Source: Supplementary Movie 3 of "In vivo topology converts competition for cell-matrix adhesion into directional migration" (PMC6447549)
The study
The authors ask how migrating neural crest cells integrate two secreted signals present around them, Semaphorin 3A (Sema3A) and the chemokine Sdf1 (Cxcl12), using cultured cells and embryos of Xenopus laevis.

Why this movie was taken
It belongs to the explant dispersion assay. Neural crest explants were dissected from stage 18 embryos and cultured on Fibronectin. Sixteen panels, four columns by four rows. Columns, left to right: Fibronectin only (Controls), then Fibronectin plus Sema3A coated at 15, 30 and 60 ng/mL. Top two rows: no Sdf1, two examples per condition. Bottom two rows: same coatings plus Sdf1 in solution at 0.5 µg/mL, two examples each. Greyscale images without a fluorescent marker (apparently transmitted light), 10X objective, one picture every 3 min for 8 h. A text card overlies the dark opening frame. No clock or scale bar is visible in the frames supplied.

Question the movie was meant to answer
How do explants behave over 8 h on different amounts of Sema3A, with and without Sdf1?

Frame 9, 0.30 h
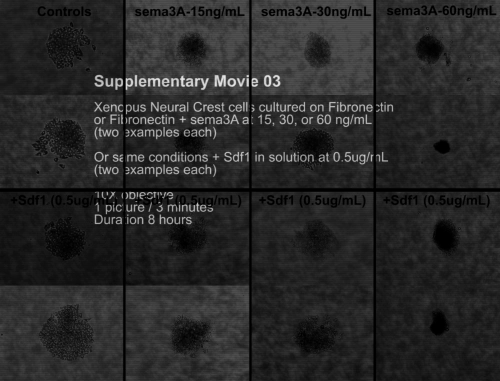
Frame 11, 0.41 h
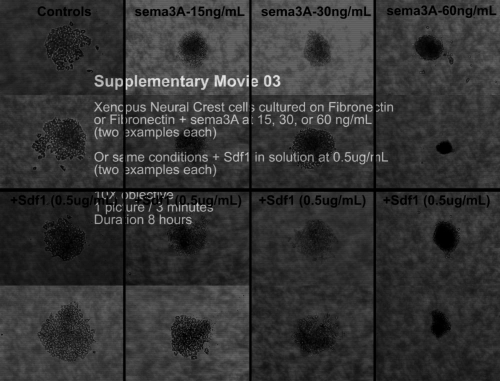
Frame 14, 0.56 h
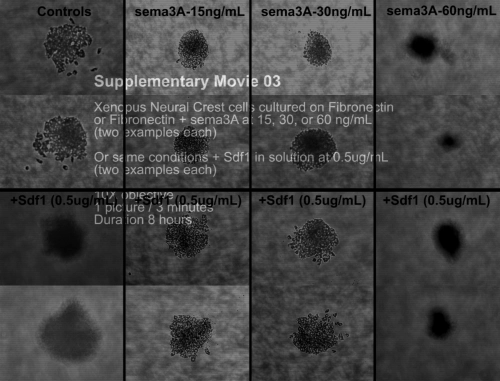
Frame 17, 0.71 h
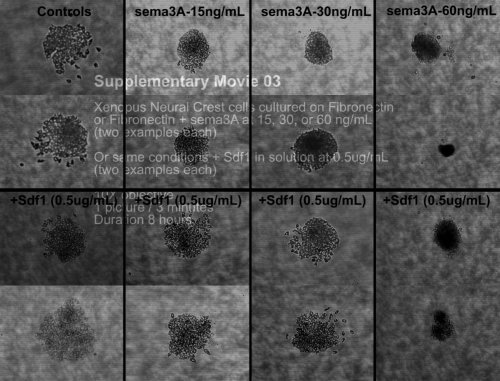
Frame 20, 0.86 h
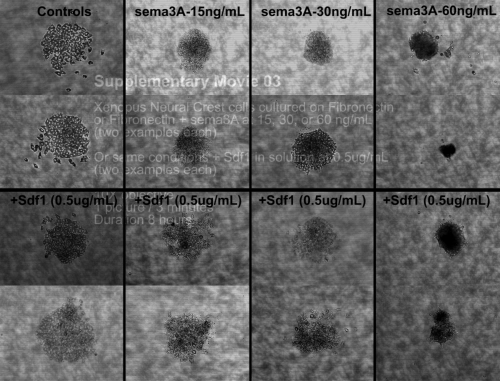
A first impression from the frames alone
Neural crest given low Sema3A plus Sdf1 breaks up earlier than neural crest given Sdf1 alone. Seen: the first 15 ng/mL + Sdf1 explant is already patchy, with gaps between cell groups, at 1.0-1.4 h and is widely broken up by about 2 h. Both Sdf1 controls without Sema3A are still broad, coherent sheets at 1.8-2.0 h and split clearly only from about 2.5-3.9 h. A simple inhibitor-plus-rescue model predicts that the Sema3A-free control disperses at least as fast. Inference: the two signals may set an optimum. Sdf1 alone may make cells so adhesive and spread that contacts persist, and a little Sema3A may trim that adhesion and let cells part. Limits: only one of the two 15 ng/mL + Sdf1 explants does this clearly (the second stays squarish for longer), blur affects that panel, and the explant may have been looser from the start.

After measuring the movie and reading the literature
Early break-up is partly a background illusion
One of two frog neural crest explants given a little Sema3A plus Sdf1 seems to break up before both explants given Sdf1 alone, but by 2 h most of its patchiness follows fixed blotches in the picture background, leaving a real loosened edge in a single explant.

What could not be tested comes first: the movie gives no focus-matched timing of break-up and no measure of cell contacts, and the claim rests on 1 of 2 explants compared with two Sdf1 controls.

The claim is that neural crest on 15 ng/mL Sema3A with Sdf1 parts earlier than with Sdf1 alone, because two opposed signals set an adhesion optimum. In the named explant, sharp frames show a real notch and loosened cells at the upper right margin from about 0.65 h. Its partner in the same condition stays compact.

The gaps seen inside it are less secure. This panel has the blotchiest background of the four compared, and it is fixed in time (r = 0.98 outside the explant). At 2 h the background accounts for 68-72% of the coarse pattern inside the explant, and after removing it the patchiness lies within or near the range of the two Sdf1 controls. Both Sdf1 explants, placed on this background, became patchier. At 1.1-1.4 h the result is less kind to this reading: background accounts for only 30-47%, and near the centre the residual patchiness exceeds both controls. In reciprocal transplants the named explant became smoother on one background but not clearly on the other two at that time. Thickness, gaps and focus remain mixed there. Focus ran in opposite directions: the controls are soft until about 1.7 h, while the named panel blurs after about 0.8 h.

Variation within a condition is large: one Fibronectin explant frays from frame 17 and the other keeps a compact core to frame 58. My automatic gap measures failed, so I do not claim equal break-up times.

The paper's larger sample does not favour the claim: median area is slightly lower with 15 ng/mL + Sdf1 than with Sdf1 alone, with broad overlap. That area is an outline including free space, so it does not exclude internal parting. Sdf1 alone gave no excess adhesion in the wash-off assay. The one hint in favour is slower single cells with Sdf1 alone than with both. It is already published and concerns speed. An adhesion optimum involving Sema3A is known in breast cancer cells.

My conclusion is narrow. In this one explant the appearance at 2 h is mostly background, the picture at 1.1-1.4 h is undecided in part, and a loose margin is real. Image effects plus ordinary variation are about 80% likely; the mechanism is untested. Labelled nuclei, even background and many size-matched explants would settle it.

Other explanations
1. Optimum: a little Sema3A trims excess adhesion so cells part sooner (about 5%). For: Fig. 5e median speed, read from the graph, about 2.25 µm/min with Sdf1 alone and about 2.95 with both. Against: 1 of 2 explants; Fig. 3c medians; the wash-off adhesion assay shows no excess adhesion with Sdf1 alone, and similar adhesion with both (Supplementary Fig. 5c); Mn2+, which activates integrins, did not lower the share of dispersing explants on Fibronectin (Fig. 7k). Mechanism untested in this movie.
2. Sdf1 alone holds sheets together longer than Fibronectin alone, Sema3A aside (about 5%). For: Fibronectin no.1 breaks before Sdf1 no.1. Against: Fibronectin no.2 keeps its core to 58 and Sdf1 no.2 breaks by 58; 2 explants each.
3. Real early loosening in this one explant from damage or a thin edge, with background minor (about 10%). For: notch in the first sharp frames; residual patchiness at 1.1-1.4 h. Against: the background share at 2 h. Neither dose nor mechanism follows from it.

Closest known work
PMC6447549 (source, opened): same assay; plots area, speed and adhesion; does not time break-up. Nearest.
PMC2913244 (opened, passages): Xenopus neural crest starts cohesive then dissociates; N-cadherin knockdown disperses faster; no Sema3A combination in the passages read.
PMC8714065 (opened, passages): 60 ng/mL Sema3A coating blocks dispersion, rescued by Piezo1 loss; no low dose with Sdf1 in the passages read.
PMC5274681 (opened, passages): in breast cancer cells Sema3A lowers speed on high and raises it on low Fibronectin, with an optimum-adhesion argument; different cells, no Sdf1 or sheet break-up in the passages read.
Left as new: only a loosened margin in one explant, which is not enough for a finding.

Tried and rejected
Three texture-threshold segmentations were rejected: changed by focus and overlays, and they failed to flag break-up visible by eye in Sdf1 no.2 at frames 58-79. Digital blur of the controls was uninformative because it used those measures. Background estimates contain late cells and leave bright ghosts, so three estimates and two radii were compared. The patchiness index mixes gaps, thickness and focus, and does not rise when Sdf1 no.2 breaks up at frame 58 much beyond frame 25, so it cannot time break-up. Frame 18 in a check is affected by overlay text and fade-in and is not used. No near-zero frame differences, so no repeated frames were found.

